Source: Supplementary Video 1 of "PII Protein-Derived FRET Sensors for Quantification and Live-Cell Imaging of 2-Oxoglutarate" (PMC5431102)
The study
The authors build genetically encoded FRET sensors for the metabolite 2-oxoglutarate (2-OG) from a cyanobacterial PII protein carrying a cyan and a yellow fluorescent protein, and test them in vitro, with bacterial samples and in living human cells.

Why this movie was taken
It is the control treatment (0 mM dm2-OG) for a companion movie in which dm2-OG, a cell-permeable compound converted to 2-OG inside cells, is added. U87-MG human glioblastoma cells transiently express the TC3-R9P sensor. Single-panel confocal view (40x oil objective, 37 °C), pseudocoloured by the ratio of FRET to CFP emission: the bar runs from 1.8 (black/blue, low) to 2.8 (red, high). The sensor's ratio falls when it binds 2-OG. Medium without the compound is added at time zero, after a baseline. One image per minute, 15 frames; the printed clock runs from -4 to 10 min. Scale bar 20 µm.

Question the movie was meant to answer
How does the sensor's FRET/CFP ratio in the cell behave over time, before and after medium without dm2-OG is added?

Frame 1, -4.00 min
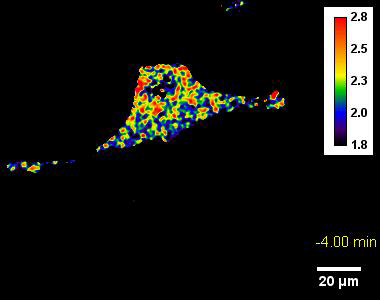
A single U87-MG glioblastoma cell is reporting its resting 2-oxoglutarate (2-OG) through the TC3-R9P sensor. The cell makes 2-OG in the TCA cycle and from glutamate, and consumes it through 2-OG dehydrogenase, transamination and 2-OG-dependent dioxygenases, so its free level reflects a balance of carbon and nitrogen metabolism. In cyanobacteria, PII reads that balance by binding 2-OG together with Mg-ATP. Here, binding changes PII's conformation and alters energy transfer between the attached cyan and yellow proteins, lowering FRET/CFP. The companion experiment raises 2-OG with a permeable ester. This cell will receive medium alone, testing whether handling, imaging or drift can shift the ratio.

Four minutes before addition, the cell body mostly reads between about 2.0 and 2.7, so much of the sensor signal sits well above the bottom of the scale, leaving room for a fall. The cell is spread, with tapering processes on two sides; their distal pieces look detached, probably because thin stretches carry too little signal or leave the focal plane. The low or unreadable patch in the upper body may be the nucleus, if sensor is scarce there. The fine mottling is probably largely pixel noise in the ratio, so it cannot be read as local pools of 2-OG.

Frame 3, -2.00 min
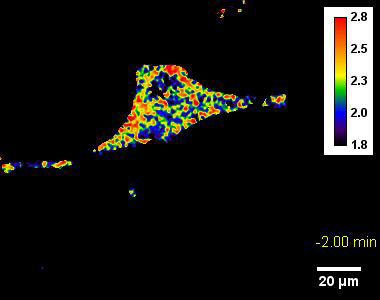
The cell holds its free 2-OG roughly steady before any addition: production and consumption are probably balanced, and the sensor's whole-cell mean stays near 2.3. The fine mottling is almost completely redrawn each minute, which supports noise over stable 2-OG pools, since a small, soluble metabolite should also even out across the cytosol within seconds. One broader bias does not rearrange: the lower margin reads about 0.1 to 0.2 below the upper margin in all three frames. A standing difference like this is more likely to come from thin, weakly signalling cytoplasm or slightly offset emission channels than from 2-OG.

The low, partly unreadable region in the upper body also persists, roughly 8 to 10 µm across, so it is probably a real structure. It fits a nucleus: PII assembles as a trimer of 12.4 kDa subunits (PMC3861474), and a trimer carrying fluorescent proteins would probably be too large to diffuse freely through nuclear pores. Low signal there makes its ratio a poor measure of nuclear 2-OG. The cell keeps its spread shape and both processes, with no sign of acute stress. A small sensor-bearing fragment appears at -3 min about 25 µm beyond the lower margin and is still near there at -2 min, perhaps part of a thin process whose shaft is too dim to see.

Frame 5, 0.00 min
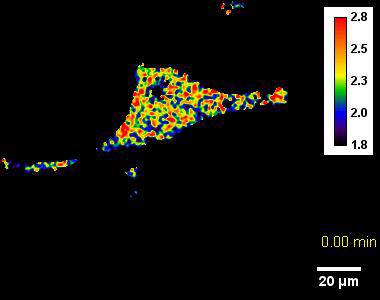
The cell reaches the moment of medium addition with its free 2-OG still near its resting level, so production and consumption probably remain matched. The sensor reads mostly 2.0 to 2.7 across the body. The lower body looks slightly higher than two minutes ago, but that is within the minute-to-minute flicker and opposite to the fall that extra 2-OG would cause. The tips of the two processes change in opposite directions, the lower one reading lower and the far one higher, as expected where little sensor makes the ratio noisy.

My nuclear reading of the upper body now looks less secure: the low zone has shrunk to an unreadable core about 6 µm wide, small for a U87 nucleus. A smaller gap also persists at the base of the process beside it. Both could be vacuoles or other organelles that exclude a cytosolic sensor, though a nucleus partly in the focal plane remains possible.

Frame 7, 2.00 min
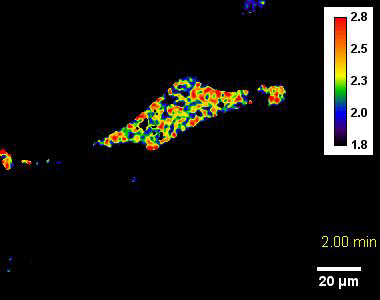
The cell keeps its cytosolic 2-OG close to resting after plain medium arrives: the sensor's whole-cell mean stays near 2.3 at one and two minutes, inside the baseline spread. In the companion movie, three cells given dm2-OG each fall by about 0.2 within the first minute. Nothing of that kind happens here, even while the shape changes strongly, which is what this control tests.

The sensor-bearing outline shrinks by about 14% in the first minute and 28% by the second. The upper corner narrows, then withdraws by roughly 17 µm, leaving a spindle aligned with the two processes; a small lobe pushes about 5 µm beyond the lower margin in the first minute. Such speed would suit a corner losing its adhesions and recoiling under actomyosin tension. A shift of the optical section is at least as likely: the broad pattern of high and low regions, partly carried over between baseline frames, is almost wholly replaced across these two minutes, and the companion cells also lose 14 to 31% of their visible area just after addition. Cooling or flow at the addition could cause either.

The sensor-poor core is smaller, about 5 µm, and has moved by some 7 µm with the changing body, so it remains a candidate for part of the nucleus. New gaps open near the lower process, perhaps displaced vacuoles or organelles cut by a different section.

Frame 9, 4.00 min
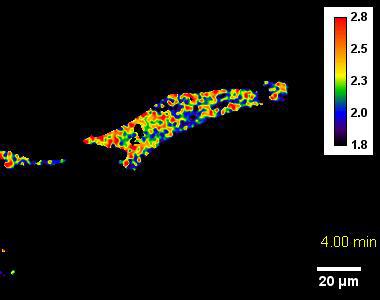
The cell still shows no sign of a rise in free 2-OG four minutes after plain medium: the sensor's whole-cell mean remains near 2.3. The lower margin reads low, around 2.0 to 2.2, while the adjoining process and lobe read high. The margin has read below the opposite edge since the baseline, so this is a standing bias, not a response to the medium; extra 2-OG would be expected to lower the ratio throughout the connected cytosol.

The cell's outline keeps changing. The upper corner regains about 5 µm in the first minute and then drops back by about 10 µm, so a single recoil is too simple an account. The lobe on the lower margin lengthens by roughly 9 µm, mainly in the first minute, and both ends of the body reach further out. Actin-driven protrusion could do this, though it would be fast; a lower optical section could also reveal thin processes near the glass, as the fuller distant strand suggests.

The gaps near the lower process persist, supporting sensor-excluding structures there, perhaps vacuoles. The upper-body core is still present as well, now close to the upper edge because the body has thinned around it.

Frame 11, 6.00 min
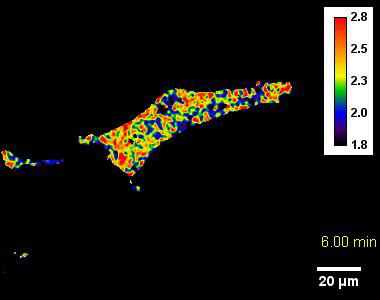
The cell still holds its free 2-OG near the resting level six minutes after plain medium. The sensor's whole-cell mean is about 2.3, and a lower-reading spell across the upper body and far process at five minutes reverses by six. The lower margin keeps its standing low reading, so noise alone does not explain it; weak sensor signal at a thin edge, or a small channel offset, is likelier than a local 2-OG pool, which should diffuse away.

The lower lobe is broadening into a triangular flap. Its side first appears as a thin strand across a gap, which then mostly fills, as if lamella spread between anchored edges. The flap grows toward the small fragments seen beyond this margin since before addition, which may be parts of a thin process. The far process also becomes continuous with the body. Spreading or a section nearer the glass could explain both; the faint distant strand does not fill out similarly, so a uniform focus shift is not clearly supported. The flap itself reads about 2.4, a little above the rest of the cell.

The gaps near the lower process shrink to about 2 µm, which weakens my stable-vacuole reading. The sensor-poor core in the upper body, by contrast, remains at about 4 to 6 µm.

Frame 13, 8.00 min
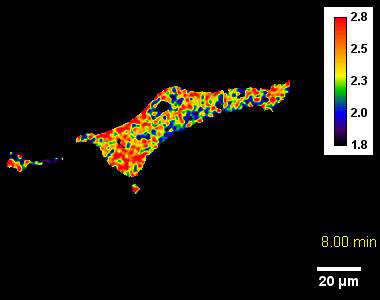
The cell still gives no sign of accumulating 2-OG eight minutes after plain medium; if anything, the sensor moves the other way. At seven minutes, the upper body falls to a mean near 2.2 while the flap reads about 2.45; by eight, the upper body is back near 2.35 and the flap is close to 2.5. The whole-cell mean, near 2.4, is now above every baseline frame for the first time. A soluble metabolite should not diverge like this between connected regions, so changing signal, pH, background or focus is likelier than local metabolism, though a small fall in 2-OG cannot be excluded. The low lower margin persists opposite a high upper margin. Slight misalignment of the two emission channels could contribute, but in the companion movie the bias runs the other way, with low upper margins, so a fixed offset of the microscope would not explain both.

The flap's ragged side becomes smooth and its tip blunter, consistent with lamella filling between anchored edges. The sensor-poor core in the upper body is sharply outlined at eight minutes as an oval about 6 µm long. It has kept its place there through the changes in shape, as part of the nucleus or a large vacuole would.

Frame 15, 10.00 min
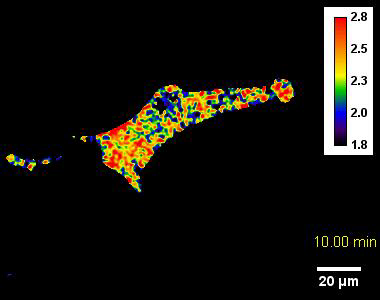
The cell ends the control with no sustained, cell-wide rise in free 2-OG: ten minutes after plain medium, the sensor has not fallen. Its whole-cell mean has settled roughly 0.1 above the baseline over the last three minutes, the opposite of a 2-OG response. The rise is strongest in the flap, about 2.4, and smaller elsewhere, while the upper body reads lower than at eight minutes, so a shared metabolic change is unlikely. In the companion movie, three cells given dm2-OG drop by about 0.2 within a minute and stay low. That fall cannot be blamed on medium addition alone, but this control's own drift is about half as large, and it comes from one cell.

The contrast between the low lower margin and the upper margin has weakened as the outline changed, as a thin-edge effect would. The upper-body core persists, irregular and about 6 µm across, beside a smaller gap; it could be part of the nucleus or a vacuole.

The cell keeps remodelling. The fragment beyond the flap joins it by a narrow bridge, then forms a tapered spike, supporting a thin process. In the last minute, the far process develops a neck before a rounded, roughly 10 µm tip, perhaps as cortical tension squeezes cytoplasm outward; a local focus change is also possible.

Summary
The U87-MG cell makes and consumes 2-OG through the TCA cycle and amino-acid metabolism. The PII-based TC3-R9P sensor binds free 2-OG and lowers its FRET/CFP ratio, so a rise in 2-OG should appear as a fall throughout the connected cytosol. From -4 to 0 min the cell body reads mostly 2.0 to 2.7, with a mean near 2.3, in fine mottling that is redrawn every minute. After plain medium at 0 min the mean stays near 2.3 to about 7 min, then settles roughly 0.1 higher from 8 to 10 min. Regional differences occur: a lower margin that reads low from the first frame onward, a brief fall in the upper body at 7 min, and high readings in the flap later.

The shape changes more than the ratio. The visible area shrinks by about 28% as the upper corner withdraws by 2 min, leaving a spindle. A lower lobe appears at 1 min, lengthens by 4 min, broadens into a flap by 6 min and carries a tapered spike by 10 min, when the far process ends in a rounded tip. Adhesion loss and actin-driven spreading could explain this; a change of optical section at addition probably contributes.

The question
The cell's ratio shows no sustained, cell-wide fall before or after medium without dm2-OG. It is steady to within a few hundredths before addition and for several minutes after, then drifts up by about 0.1, mainly in the lower body and flap, opposite to the effect of added 2-OG. In the companion movie, three cells given dm2-OG each fall by about 0.2 within one minute and stay low, so a response of that size would have been visible here.

The movie answers the question partly. It clearly argues against a medium-induced fall, but the drift is about half the size of the dm2-OG response, comes from one cell and has no identified cause. It also cannot show that this cell's sensor would have responded to dm2-OG. In another PII-based sensor, in cyanobacteria, the untreated control drifted too, downward, which its authors put down to bleaching (PMC6315671). Means from several control cells, with both raw channels, would settle the drift.

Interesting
First, the corner withdraws within two minutes of medium addition, while a flap grows opposite. Fragments already lie beyond that margin from -3 min, near where the flap and its spike later form, so it may follow a pre-existing thin process. The companion cells also lose visible area just after addition, so handling or focus may be a shared cause. I am moderately confident of remodelling but not of its cause. Z-stacks with a membrane or actin marker, with and without addition, would test it.

Second, the flap reads high while the upper body reads lower at 7 and 10 min. Diffusion should even out 2-OG, so sensor signal, background or pH probably differs; a true gradient is unlikely. A 2-OG-insensitive sensor, a pH reporter and both raw channels would distinguish these.

Third, a sensor-poor core about 4 to 8 µm across stays in the upper body in every frame, shifting by less than about 12 µm while the cell reshapes around it. Two companion cells have similar central low-signal zones. It could be part of the nucleus or a large vacuole. I lean toward the nucleus but am unsure; nuclear and lysosomal dyes in z-stacks would tell.

